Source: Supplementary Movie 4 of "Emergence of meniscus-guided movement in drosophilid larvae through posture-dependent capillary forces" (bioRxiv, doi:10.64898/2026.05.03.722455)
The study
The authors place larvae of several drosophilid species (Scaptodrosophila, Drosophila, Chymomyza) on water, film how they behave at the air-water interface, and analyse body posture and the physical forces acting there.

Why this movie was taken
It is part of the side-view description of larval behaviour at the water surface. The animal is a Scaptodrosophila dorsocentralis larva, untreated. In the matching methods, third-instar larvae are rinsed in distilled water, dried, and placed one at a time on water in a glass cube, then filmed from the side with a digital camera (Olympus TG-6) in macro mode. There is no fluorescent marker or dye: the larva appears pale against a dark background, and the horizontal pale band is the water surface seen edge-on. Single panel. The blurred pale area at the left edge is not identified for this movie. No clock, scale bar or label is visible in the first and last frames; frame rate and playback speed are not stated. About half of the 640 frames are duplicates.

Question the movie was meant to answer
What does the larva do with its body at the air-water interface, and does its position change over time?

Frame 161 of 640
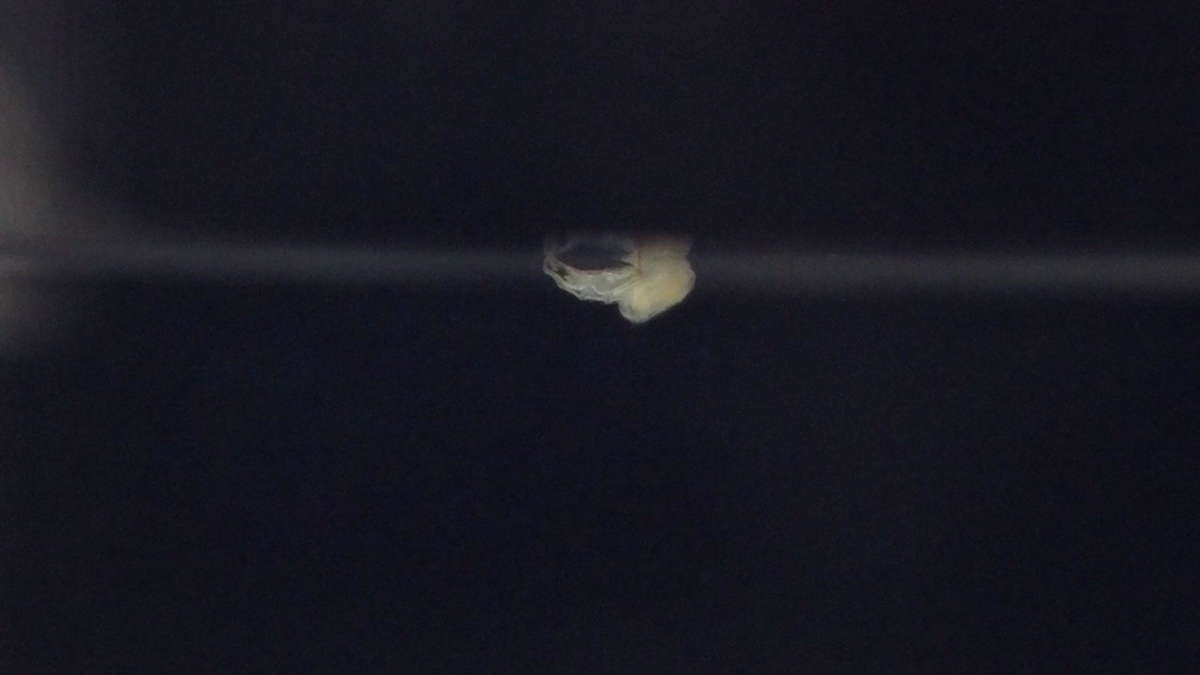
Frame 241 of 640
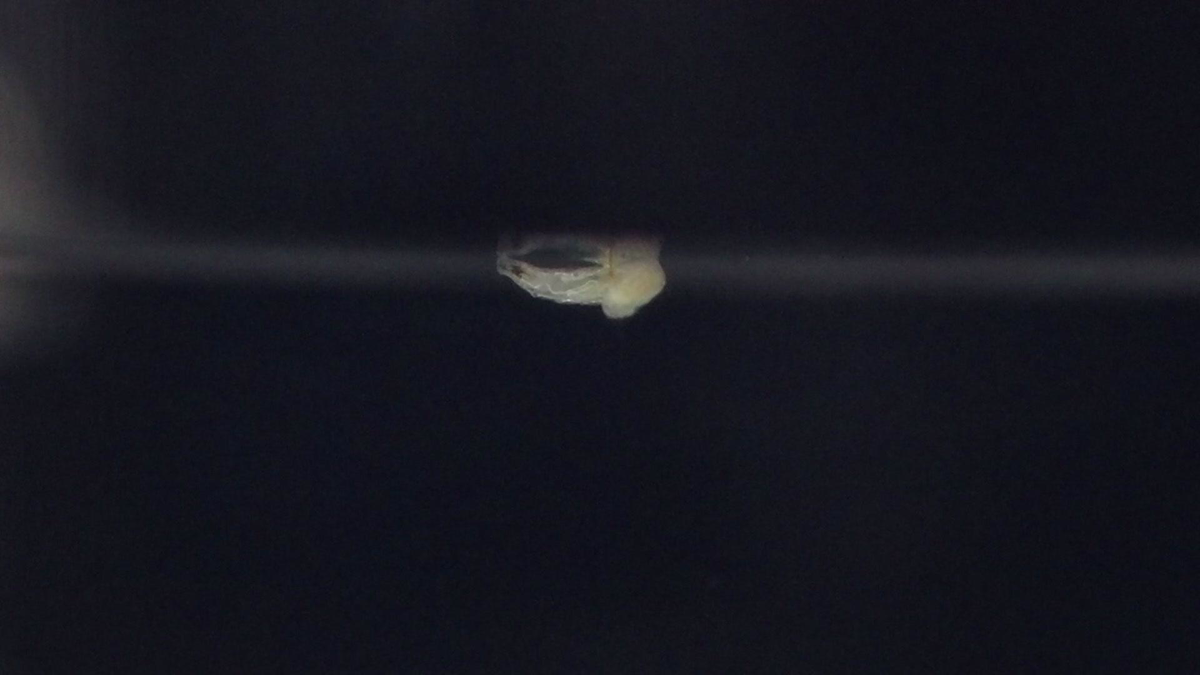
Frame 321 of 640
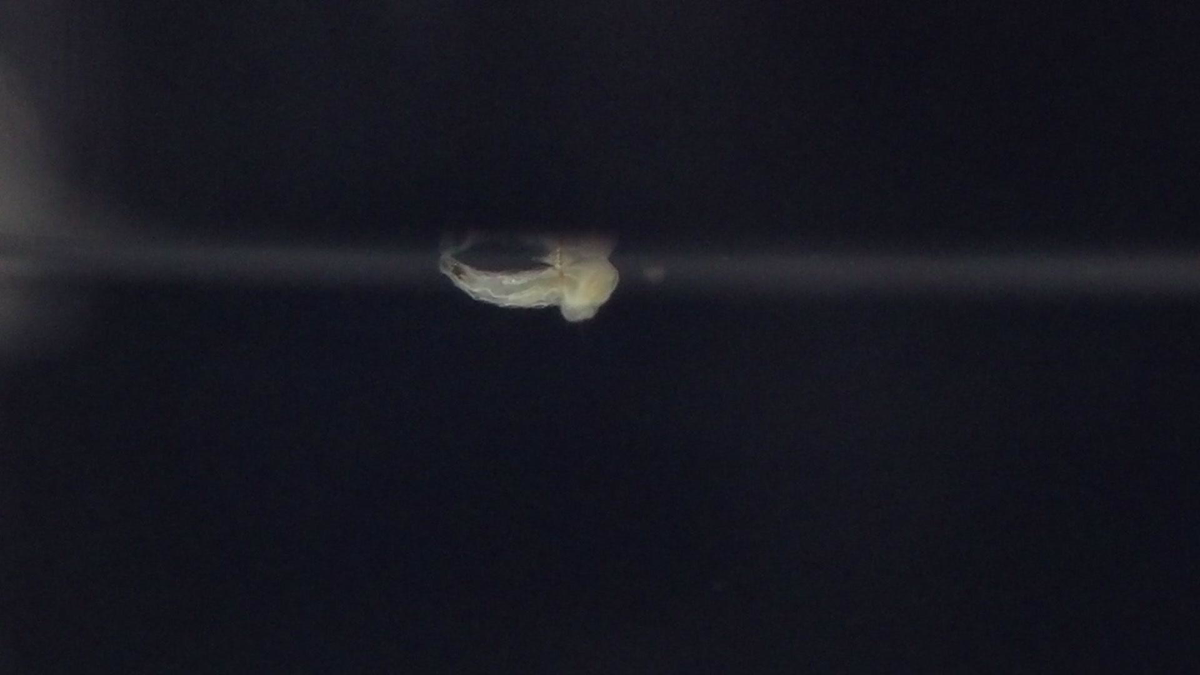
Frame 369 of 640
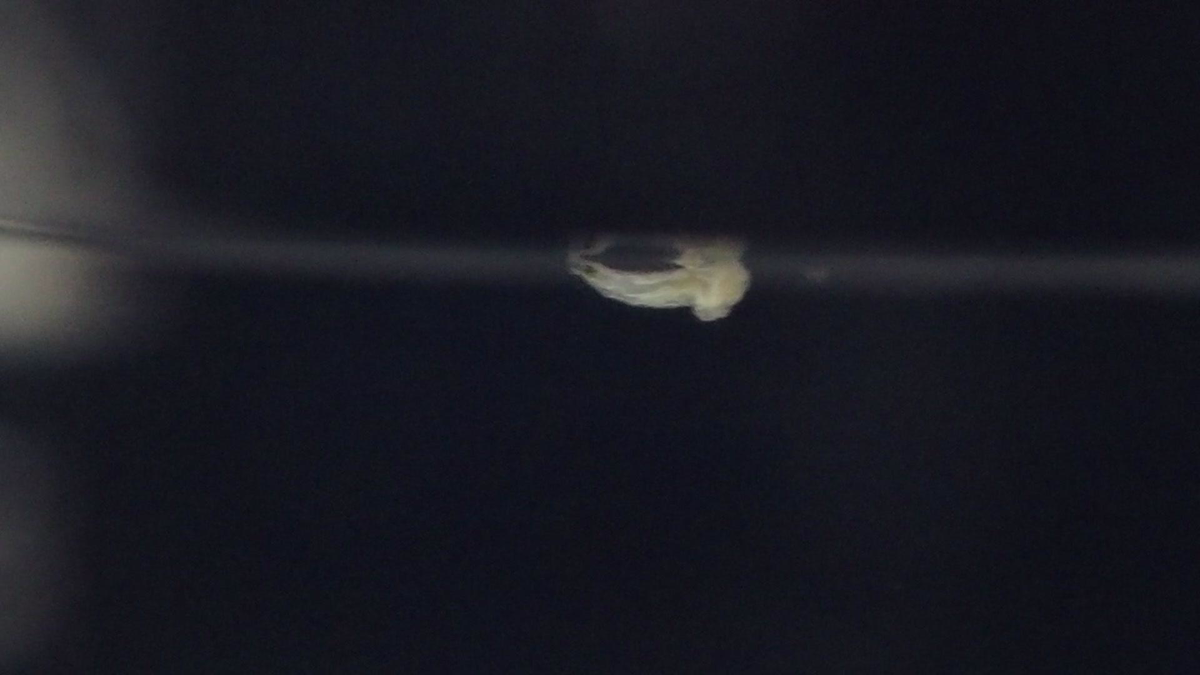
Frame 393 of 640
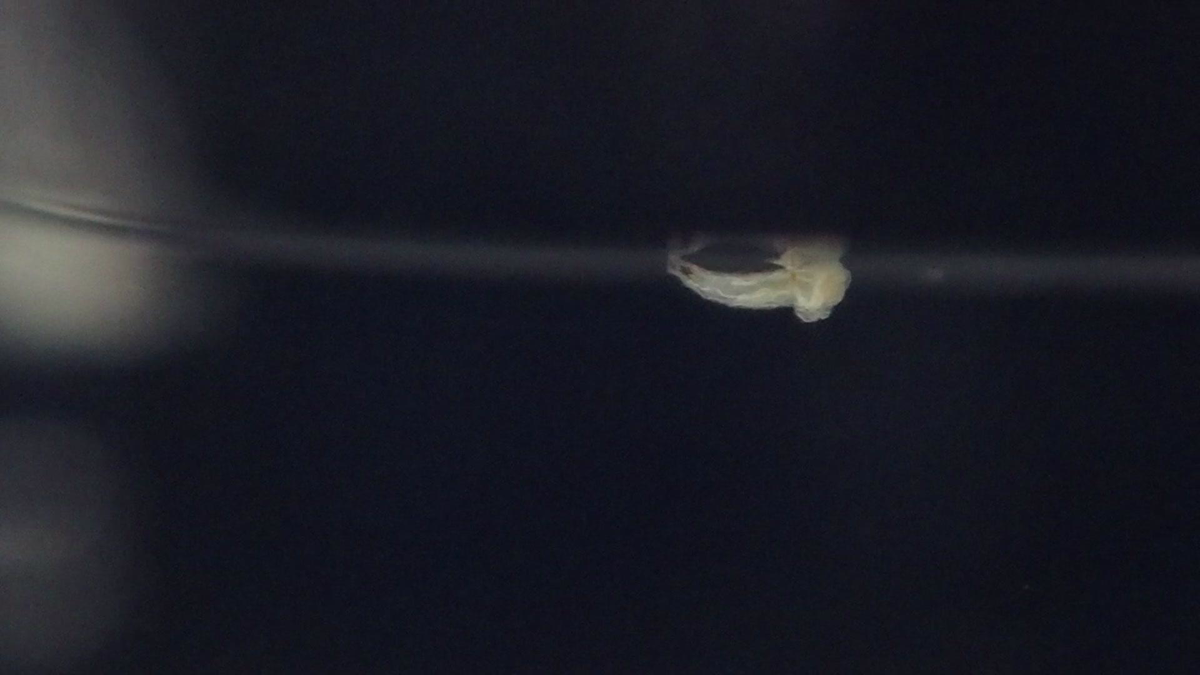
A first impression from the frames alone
Acceleration is continuous through the camera pan, but the speed-distance curve may not follow one simple capillary law. Seen, as rough readings from the contact sheets: the rear moves about 0.15 then 0.24 sheet pixels per frame before the pan; the rear-to-speck gap grows at about 0.3, 0.4, 0.5 and 0.8 through the pan; the still-camera rate afterwards runs from about 0.9 to about 4. The pieces join smoothly, which supports using the speck as a reference. Placed against remaining distance, speed seems to rise steeply over a short early distance and more gently nearer the wall. Established: a wall meniscus decays over about a capillary length, so linear drag predicts roughly exponential speed with distance. Inference: the early rise may reflect start-up inertia, a contact geometry that improves with time, speck drift, or the curved wall or corner. The kink could also be parallax error.

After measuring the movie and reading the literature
Larva's speed curve bends, but size is uncertain
A fly larva drawn up the curved water edge towards a wall keeps speeding up, and its speed does not follow one simple curve against distance, but how strong the bend is depends on which end of the animal is tracked and on a reference speck that does not move rigidly with the scene, so the cause, possibly ordinary water drag, is not settled.

What failed first: the smooth join that the first reader used to trust the floating speck is not in the raw data, and the cause of the bend in the speed curve could not be tested, because drag, depth and three-dimensional posture are not measurable in one side view.

A Scaptodrosophila dorsocentralis larva hangs under the surface in an S and is drawn along the rising meniscus to a glass wall. The acceleration is real in this one larva: the rear goes from 0.31 to 0.78 px/frame before the camera pans and from 1.6 to 14 px/frame after it.

During the pan the rear-to-speck rate drops from 0.82 to 0.59 px/frame. The gap depends on camera position by 7-10% of speck shift in 6 of 6 fits. The simplest reading is that the speck lies deeper than the larva; lens distortion or larval motion in depth were not tested. Correction restores a nearly smooth rise. The blurred wall is worse, at 0.56 of the speck.

The bend is present in 8 of 9 combinations of correction and body point, and reversed in one, the uncorrected head. Its size is not fixed: the ratio of near to far decay length runs from 0.63 to 4.1. Correcting the speck does not flatten it at the rear; it steepens the far half from 1.57 to 1.14 mm. The body point matters most early on. Projected body length grows from 137 to 172 px by frame 297, so the early decay length is 0.86 mm at the rear and 2.8 mm at the head.

The corrected head gives 2.6 mm far and 4.6 mm near. Movie 5, one larva under a fixed camera, gives 2.5 and 4.3 mm, without any lengthening of its outline. So a mild bend appears in 2 of 2 larvae and does not need a pan. Capillary pull with drag becoming partly quadratic beats a single free exponential in 8 of 9 choices and in Movie 5, but freeing the decay length always takes it below the expected 2.7 mm, and the crossover speed differs about sevenfold. Inertia does poorly. A wide meniscus remains possible; that measurement is fragile.

The preprint reports gradual acceleration for this movie and plots velocity against time (Fig. 3d), not against distance in what I read. Failure of Stokes drag near a meniscus wall is already noted for spheres (PMC8004620). The result is mostly a caution about measuring from this movie. The possible post-S turning of the front half is a weak lead: one larva for, one against.

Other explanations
(a) Start-up inertia: adding it lowers the corrected head rms from 0.219 to 0.178, still far from 0.081 for linear+quadratic drag, and needs a relaxation time of about 0.9 s, longer than my estimate of 0.05-0.25 s for a millimetre body. 0.05.
(b) Wider meniscus with linear drag: the surface line decays over 330 +/- 6 px, about 4.3 mm, close to the near-wall 4.7 mm. Against: a tilt term makes the fit degenerate (L 22 px), and Movie 5 bends in a round dish. 0.3 for the residual.
(c) Real turning or extension that improves thrust: early lengthening coincides with the early acceleration; the front part does not thin (30 to 33.8 px) while lengthening from 88 to 115 px, against constant-volume stretching. Against: no lengthening in Movie 5 (0 of 1). 0.15.
(d) Speck drift: -0.02 px/frame with camera still, too small for the dip; later drift and motion in depth of the larva untested. 0.15.
(e) Lens or refraction distortion across the field instead of depth: not tested. 0.15 for part of k.
(f) Motion blur or edge threshold: template tracking gives the same k, with 4 px total drift between trackers. Under 0.05.

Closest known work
Nearest opened: PMC8004620, a floating sphere moved by the meniscus of a wall. Same: capillary force set by the capillary length, balanced by inertia and drag, with the warning that Stokes drag may fail at Reynolds number above 20 and quadratic drag is used. Differs: inert sphere, repulsion, dielectric liquid. Left as new: only a speed-distance bend in two larvae, of unsettled cause. PMC8192529 (opened): Dixa larvae held under the surface and swimming by body waving; not passive wall approach. PMC11714184 and PMC6718406: search summaries only. Hu and Bush 2005, the source's framework, was not found in the searches and not opened.

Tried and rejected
My own first reading, that parallax and projection explain most of the bend, is withdrawn: correcting parallax steepens the rear's far half. Wall blob and disc as landmarks: rejected, 0.56-0.57 of the speck. Contact line: usable only from about frame 403, moves at about 0.83 of the speck; used only to bridge frames 459-473, an assumption behind all distances before the pan. Meniscus fit from x = 360 failed and the tilt version was degenerate. PDMS mimic as passive control: speeds up mildly, then slows; too large for comparison. Yaw versus true lengthening: not separable.

